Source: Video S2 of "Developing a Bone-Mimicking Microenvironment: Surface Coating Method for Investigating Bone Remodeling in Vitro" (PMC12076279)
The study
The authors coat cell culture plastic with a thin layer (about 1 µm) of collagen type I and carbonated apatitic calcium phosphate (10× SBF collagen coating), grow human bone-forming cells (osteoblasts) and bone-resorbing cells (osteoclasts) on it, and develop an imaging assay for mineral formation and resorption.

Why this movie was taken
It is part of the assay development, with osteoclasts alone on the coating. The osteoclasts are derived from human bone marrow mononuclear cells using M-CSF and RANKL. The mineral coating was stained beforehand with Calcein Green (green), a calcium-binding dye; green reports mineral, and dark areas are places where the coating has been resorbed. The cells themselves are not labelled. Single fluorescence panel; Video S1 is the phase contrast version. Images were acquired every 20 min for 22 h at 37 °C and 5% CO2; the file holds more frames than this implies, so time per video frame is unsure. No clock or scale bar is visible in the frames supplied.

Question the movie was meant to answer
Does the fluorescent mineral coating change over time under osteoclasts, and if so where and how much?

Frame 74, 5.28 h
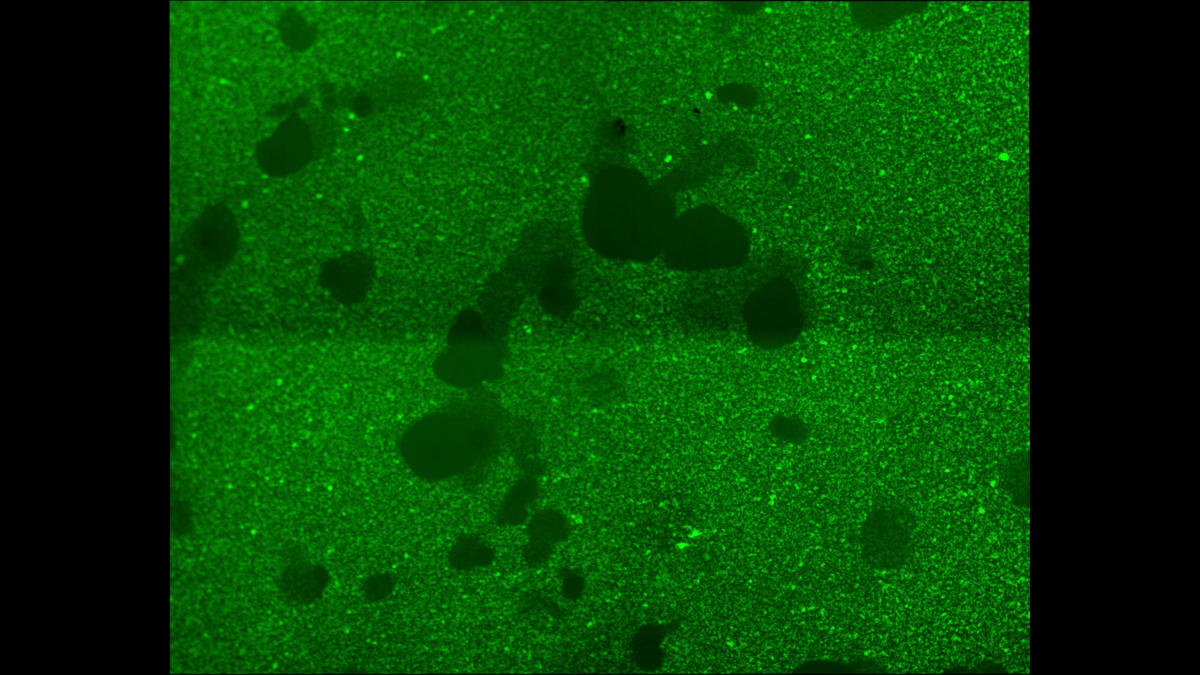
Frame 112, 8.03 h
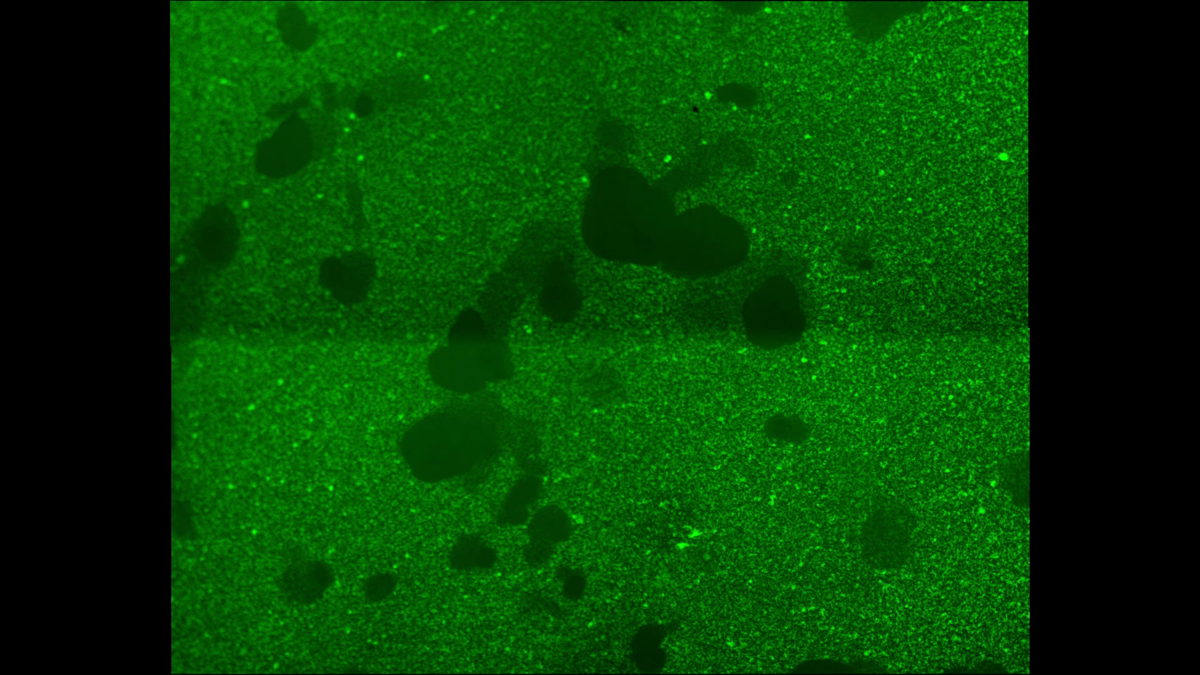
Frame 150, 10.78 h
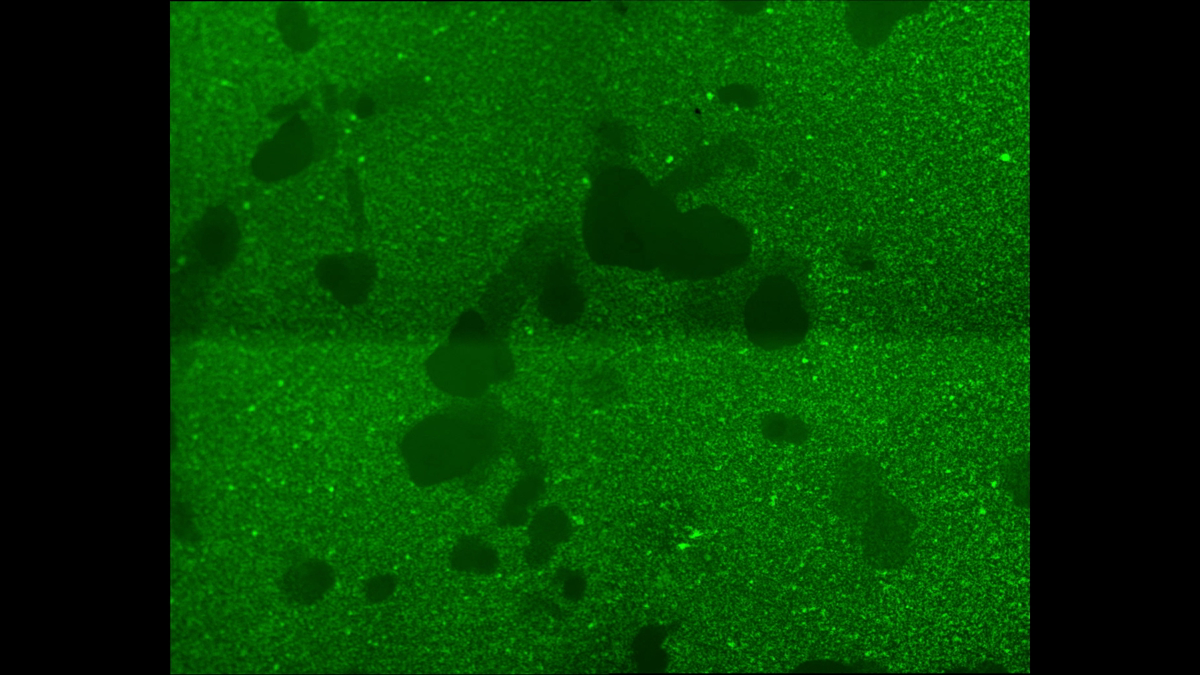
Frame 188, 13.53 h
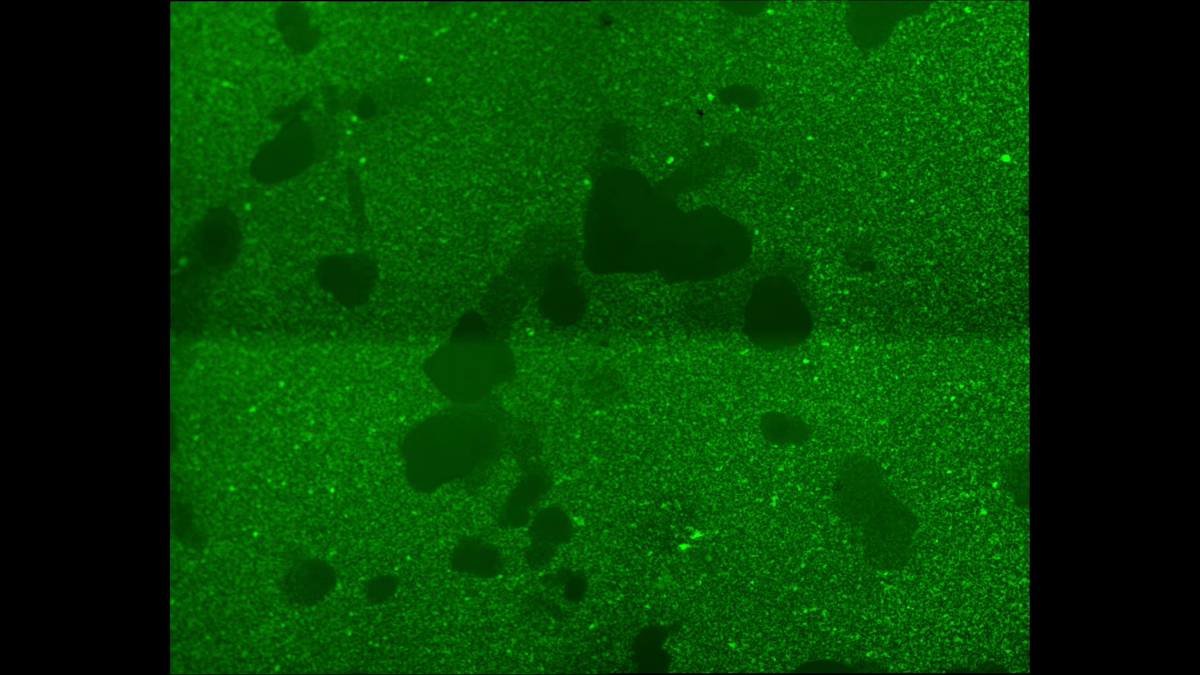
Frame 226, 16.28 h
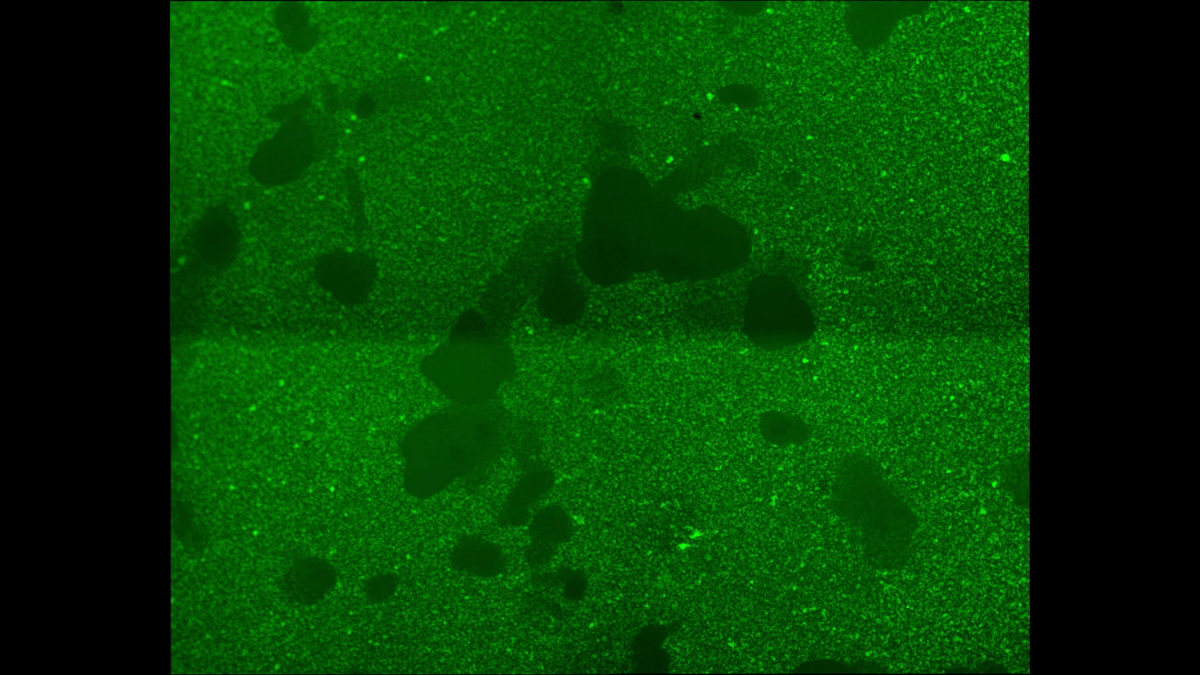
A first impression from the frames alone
A cell-sized area of intact coating loses its mineral over its whole area at once, without an advancing edge. Seen: from about 7 h the grain fades together over an area about the size of the neighbouring patch and ends smooth like a cleared floor by about 16 h. Other sites grow mainly by moving a sharp margin sideways. Established: acid under a ruffled border acts over the whole sealed area. Inference: this may be one complete pit-forming event from intact surface to bare plastic, so grain loss against time would give a vertical dissolution rate for a coating of about 1 µm. It also suggests two geometries of resorption in one field.

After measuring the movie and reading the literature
One mineral patch fades all at once
At one of 22 sites where mineral was lost in a single movie of bone-resorbing cells, a cell-sized area beside an older pit faded everywhere together over about five hours, whereas most of the other sites grew along an edge.

Cause is untested here: there is no cell-free well, inhibitor, actin or pH label, and the finding rests on one event among 22 sites of mineral loss in one movie.

The fading itself is real. Beside an older pit at the lower right, a patch of about 3,000 pixels keeps its brightness until about 6 h, then falls together from about 6.5 to 11.8 h while its grain smooths until about 16 h; neighbouring coating stays put. Half-loss times in the core are 9.08 ± 0.22 h although each place needs about 3.9 h to fade. There is almost no gradient, though the rim lags slightly. Because that core was chosen by hand, I scanned all sites with identical discs. At 14 pixels radius, 165 of 214 discs in this site are synchronous and none in the eight other sites large enough. With smaller discs one weak, slow site and a small part of the central site also pass. Most other sites have half-loss times spread by more than their local duration, but some are not clean linear fronts. The same site later adds a lobe gradually, between about 11 and 21 h. Times may be 10% too long.

The phase-contrast movie gives only partial support for a cell exactly on the patch. Smoothing there lags the green loss and never covers more than about 60%. Masking by a cell is nevertheless unlikely: 45 vacated pixels in the patch stayed dark, and ten other coated areas that turned smooth and textured again barely changed brightness. The old pit's nearest part brightens briefly as loss begins and this weakens with distance, which I infer, without proof, to be released labelled material.

The best-supported account is ordinary: an osteoclast extends from its old pit, dissolves a new footprint, then enlarges it sideways. Pits, trenches that start as pits, and faster demineralisation than collagen removal are already described on bone. Left as new is one image-based time course of mineral loss on a thin coating; bone pits were followed by collagen, which clears from the centre outward. That contrast spans different labels and substrates.

The proposed dissolution rate is not supported as a measurement: residual signal is about 70% of the surroundings, with no dark reference or local thickness. The source paper gives only start and end areas, end-point images and a leading edge by SEM. I score it as a real single example of a known behaviour.

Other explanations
1. Optical masking by a cell over intact coating, about 5%. Clean test in the patch is small: 45 px that were phase-smooth and then textured again stayed dark (80 to 81; grain 4.8 to 3.8). Field-wide, 15 areas were phase-smooth and later regained texture; the 10 on coating (starting green 82 or more) changed by at most about 5 units when smooth, against about 28 here. One of those 10 did lose grain, from 9.4 to 4.9, so grain alone can be altered without loss of intensity; the intensity fall is the firmer evidence.

2. Drift, focus, bleaching or display artefact, under 2%: adjacent coating is stable.

3. A very fast front between 20 min images, about 5%: could describe arrival of the cell, not the hours-long loss at each pixel.

4. Centrifugal clearing, about 6%: the rim does lag, by 0.1-0.4 h at t50 and up to 0.7 h at 10% loss. A short centrifugal start cannot be excluded, partly because smoothing mixes rim and intact signal.

5. Acid leakage, chemical dissolution or thinning not due to one sealed cell, about 6%: not testable without labels or a cell-free well; the lag of phase smoothing behind green loss leaves it open.

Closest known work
Nearest: PMC5482982 (opened). Time-lapse of human osteoclasts on bone slices: stationary pits under a round sealing zone; trenches that start as pits and then move sideways. Same: two geometries and the switch. Differs: collagen label on thick bone, clearing centrifugally; here a mineral label on a thin coating, lost nearly simultaneously.

PMC8042231 (opened): review; pits erode perpendicular to the surface over hours, 90% of trenches start as pits, demineralisation is faster than collagenolysis. It makes this result expected.

PMC10978898 (opened): live pit and trench dynamics on bone under cathepsin K inhibition; collagen label.

PMC9437204 (opened): real-time impedance of calcium phosphate resorption; bulk signal.

PMC7460581, PMC4665108 (abstracts only): pit against trench.

Left as new: one image-based time course of mineral loss across one pit on a thin coating.

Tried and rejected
A front across the core: plane fits, edge shells and maps found none, while the same methods find the lobe and other sites. Hand-picked core as the cause of the result: a uniform disc scan still singles out this site at 14 px; at smaller sizes the weak slow site and part of the central site also pass. Masking: small clean test in the patch plus 10 field-wide areas, no comparable darkening. Simple rate law: logistic rms 0.53, ramp 0.83, exponential 0.91, so constant-rate thinning is not established. My earlier wording that the phase-smooth area extends as loss begins was too strong; it lags. Slow brightening of the old pit as mineral return: grain stays at 7.

